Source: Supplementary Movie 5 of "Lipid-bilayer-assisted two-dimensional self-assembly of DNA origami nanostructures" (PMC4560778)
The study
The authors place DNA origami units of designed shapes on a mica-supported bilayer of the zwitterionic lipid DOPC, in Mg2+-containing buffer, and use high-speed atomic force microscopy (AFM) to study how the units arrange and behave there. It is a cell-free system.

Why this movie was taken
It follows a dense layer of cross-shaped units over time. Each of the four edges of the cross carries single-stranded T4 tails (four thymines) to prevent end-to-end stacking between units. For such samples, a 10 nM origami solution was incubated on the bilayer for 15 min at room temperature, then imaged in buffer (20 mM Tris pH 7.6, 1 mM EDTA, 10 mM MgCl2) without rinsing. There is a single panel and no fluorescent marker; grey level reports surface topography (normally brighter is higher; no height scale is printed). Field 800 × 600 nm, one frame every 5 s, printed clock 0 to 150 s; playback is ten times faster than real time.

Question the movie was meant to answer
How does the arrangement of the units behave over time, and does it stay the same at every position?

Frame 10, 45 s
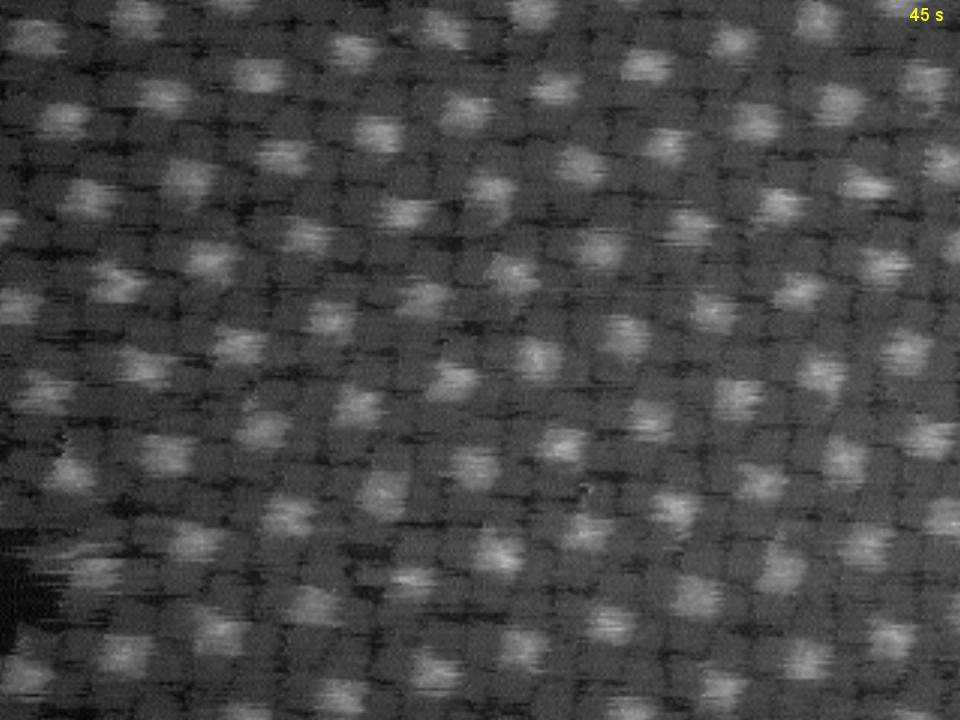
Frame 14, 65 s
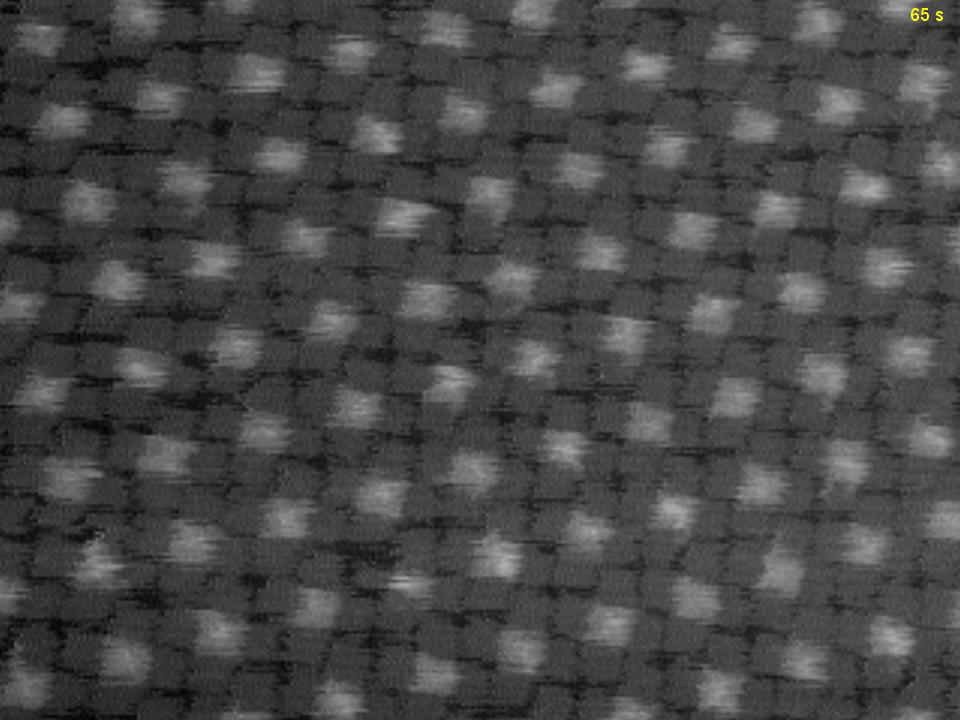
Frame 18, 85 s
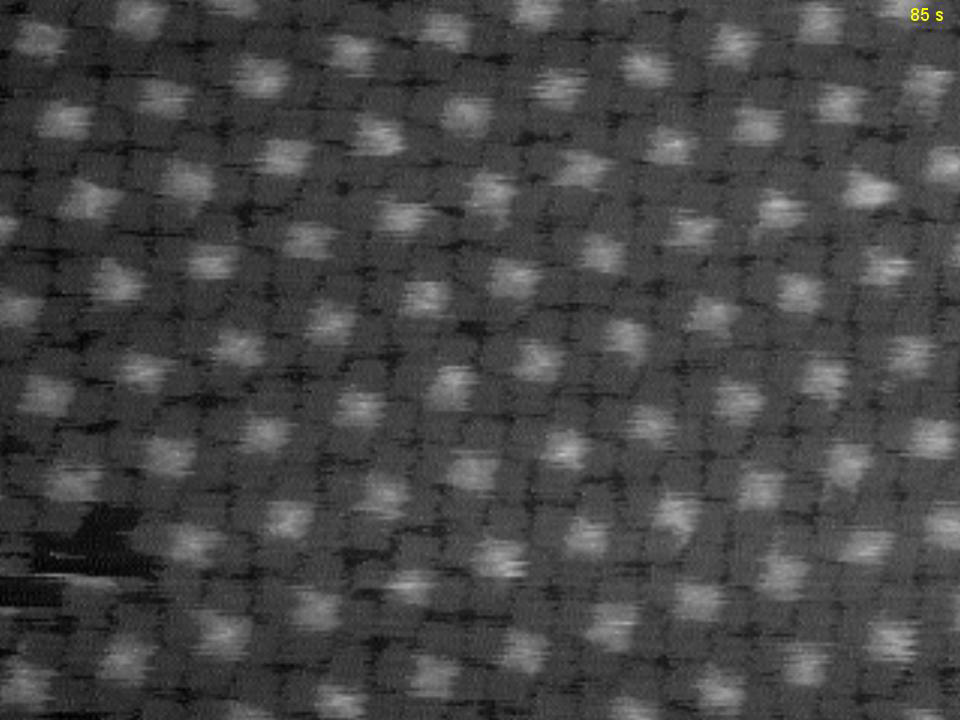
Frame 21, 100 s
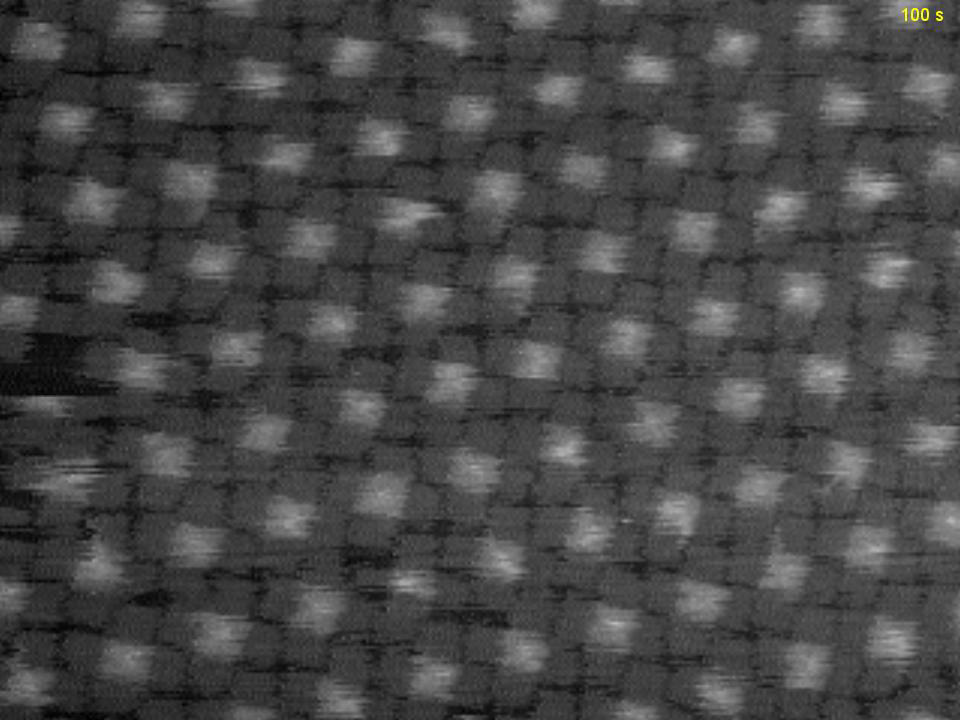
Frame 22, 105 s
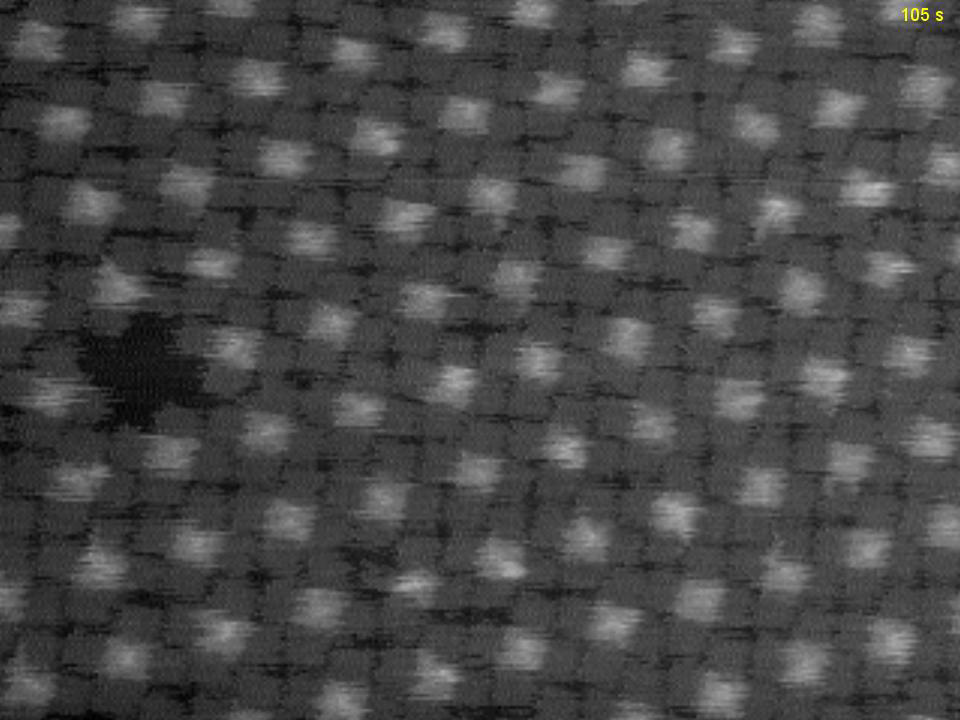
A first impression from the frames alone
Assignable hops run mostly along the lattice row closest to the fast-scan axis. Seen, using the assignments in the notes: about nine moves (45, 55, 60 refill, 85, 90, 105, 115 and two at 125 s) run sideways along the rows, and about three (60, 110, 115 s) run along the columns. Inference: lateral force from the tip acts mainly along the scan line, so it could select which neighbour jumps. Alternatives: the vacancy exchanges with the left edge, which favours sideways moves; the two ribbons of the cross may make its arms unequal; or the sample is too small. The count is small and depends on interpretation, but it is a sharper tip test than asking whether a move fell mid-scan.

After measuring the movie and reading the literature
Sideways bias of a wandering hole not established
A missing-unit hole wandering in a packed DNA-origami layer seemed to hop mostly along the microscope's scan lines, but in a line-by-line recount 6 of the 10 sideways hops are one pair of sites at the picture edge, and elsewhere the two lattice directions are used about equally in a sample too small to exclude a modest bias.

The deciding test, scanning the same hole at another angle or force, cannot be run here. What follows rests on one hole in one movie, with hops assigned by hand.

The movie shows a nearly perfect sheet of plus-shaped DNA origami in which a unit-sized hole wanders at lower left. The first reader counted about nine hops along the row nearest the scan line and three along the column, and suggested that the sideways push of the tip chooses which neighbour jumps. The fitted lattice repeats, 77.6 and 73.6 nm, are nearly perpendicular and each about 15° from an image axis. By geometry neither should be preferred.

I read each site line by line. A neighbour with a bright spur serves as a tracer; it moved once down a column and once along a row. Frames 13 and 26 are explained with fewest moves if scanning ran from bottom to top, which is inferred. On that reading there are ten row and seven column moves. Six of the ten are one shuttle between site (-3,2) and its half-visible neighbour at the border. Without it the count is 4:7. Four column moves are weak flickers; without these the count is 10:3, and without both 4:3. Distinct links are 5:4. Downward scanning gives about 15:7, or 9:7 without the edge pair.

Several of these numbers go against my reading. The 10:3 tally has a two-sided p of 0.09 and a one-sided p of 0.046, and isotropic simulations reached a share of 0.75 in only 1-8% of runs. Removing the edge pair is partly a choice made after seeing the data, and a true scan effect could itself cause such a shuttle. Intervals on the remaining counts are wide. Yet repeated returns are not independent, and away from the shuttle no tally shows an excess that could be told from equality.

Raster sampling did not create the excess in simulation. The tip may still trigger hops: 15-20 partly dark against 7-9 wholly dark site views is more than slow thermal hopping gives, but fast thermal hopping gives similar partial counts. That concerns timing, not direction, and the cause of the hops is untested.

The four other movies opened offer no match. Supplementary Fig. 14d shows spots like vacancies in single frames, without a path. The source reports the defect diffusing and filling without hop directions. Tip effects on DNA origami are published.

Verdict: a sideways majority is in the raw tally; a directional preference is not established, and tip selection of the hop axis is not supported by these counts.

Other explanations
1. The tip selects the hop axis (about 10%). For: 10:3 without flickers; bright streaks with several changes; in frame 26 two row moves at row 531. Against: three clear b moves among the 13 clear ones; no excess away from the edge pair. Not tested: scan rotation, force.

2. The tip helps trigger hops without selecting direction (about 50%; compatible with the best explanation). For: 15-20 partial against 7-9 whole site views over six threshold settings; thermal hopping at about 20 hops gave about 6 partial and 19 whole, tip-gated at about 16 hops 17 and 15; the hole sat still in frames 27-29. Against: thermal hopping at 0.6-0.8 hops/s gives similar partial counts, 14-17; the simulation covers 22 frames of a hole always in view and matches neither model exactly.

3. Raster sampling makes row moves easier to see. Tested, not supported: pooled row share 0.49-0.50 (thermal), 0.50-0.55 (tip-gated).

4. Unequal arms of the unit (about 5%): unit orientation cannot be seen; the tracer moved both ways.

5. Exchange with units outside the left edge: likely for the frame 13 refill and the entries at frames 18 and 21, which have no assignable direction and were left out. Counting them as sideways would raise the row count.

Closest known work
Nearest opened: PMC4560778 (source; keyword passages, Methods, Fig. 5): the same defect diffusing and filling, without directions. Left over as new would be a hop-axis preference, and the counts do not establish one.

PMC7496922 (opened at keyword passages): HS-AFM tip effects on streptavidin on DNA origami; dissociation may be dominated by lateral tip forces. Same general cause; differs in being a binding assay with no lattice vacancies or hop axes.

PMC9268156 (opened at keyword passages): review of origami on bilayers; mentions grid defect repair and close packing, no vacancy hop directions.

PMC12058615 (not opened, abstract only): fast origami lattices on mica.

PMC9799019 (not opened, abstract only): vacancies in colloidal crystals often hop back, which resembles the shuttle here.

From memory only: HS-AFM work on anisotropic point-defect diffusion in streptavidin crystals; not found in checks, so a lead, not a test.

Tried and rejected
Odd/even alternation of the slow-scan direction: no consistent parity signal; this test has no positive control, so it does not prove a fixed direction. Drift: about 10 pixels in y over the movie, removed, against about 90-pixel spacing. Raster sampling bias: simulated, negligible. Other movies: no matching vacancy. Supplementary time series as a second sample: no hop that can be followed. Partial/whole-view test for tip triggering: suggestive, not decisive.

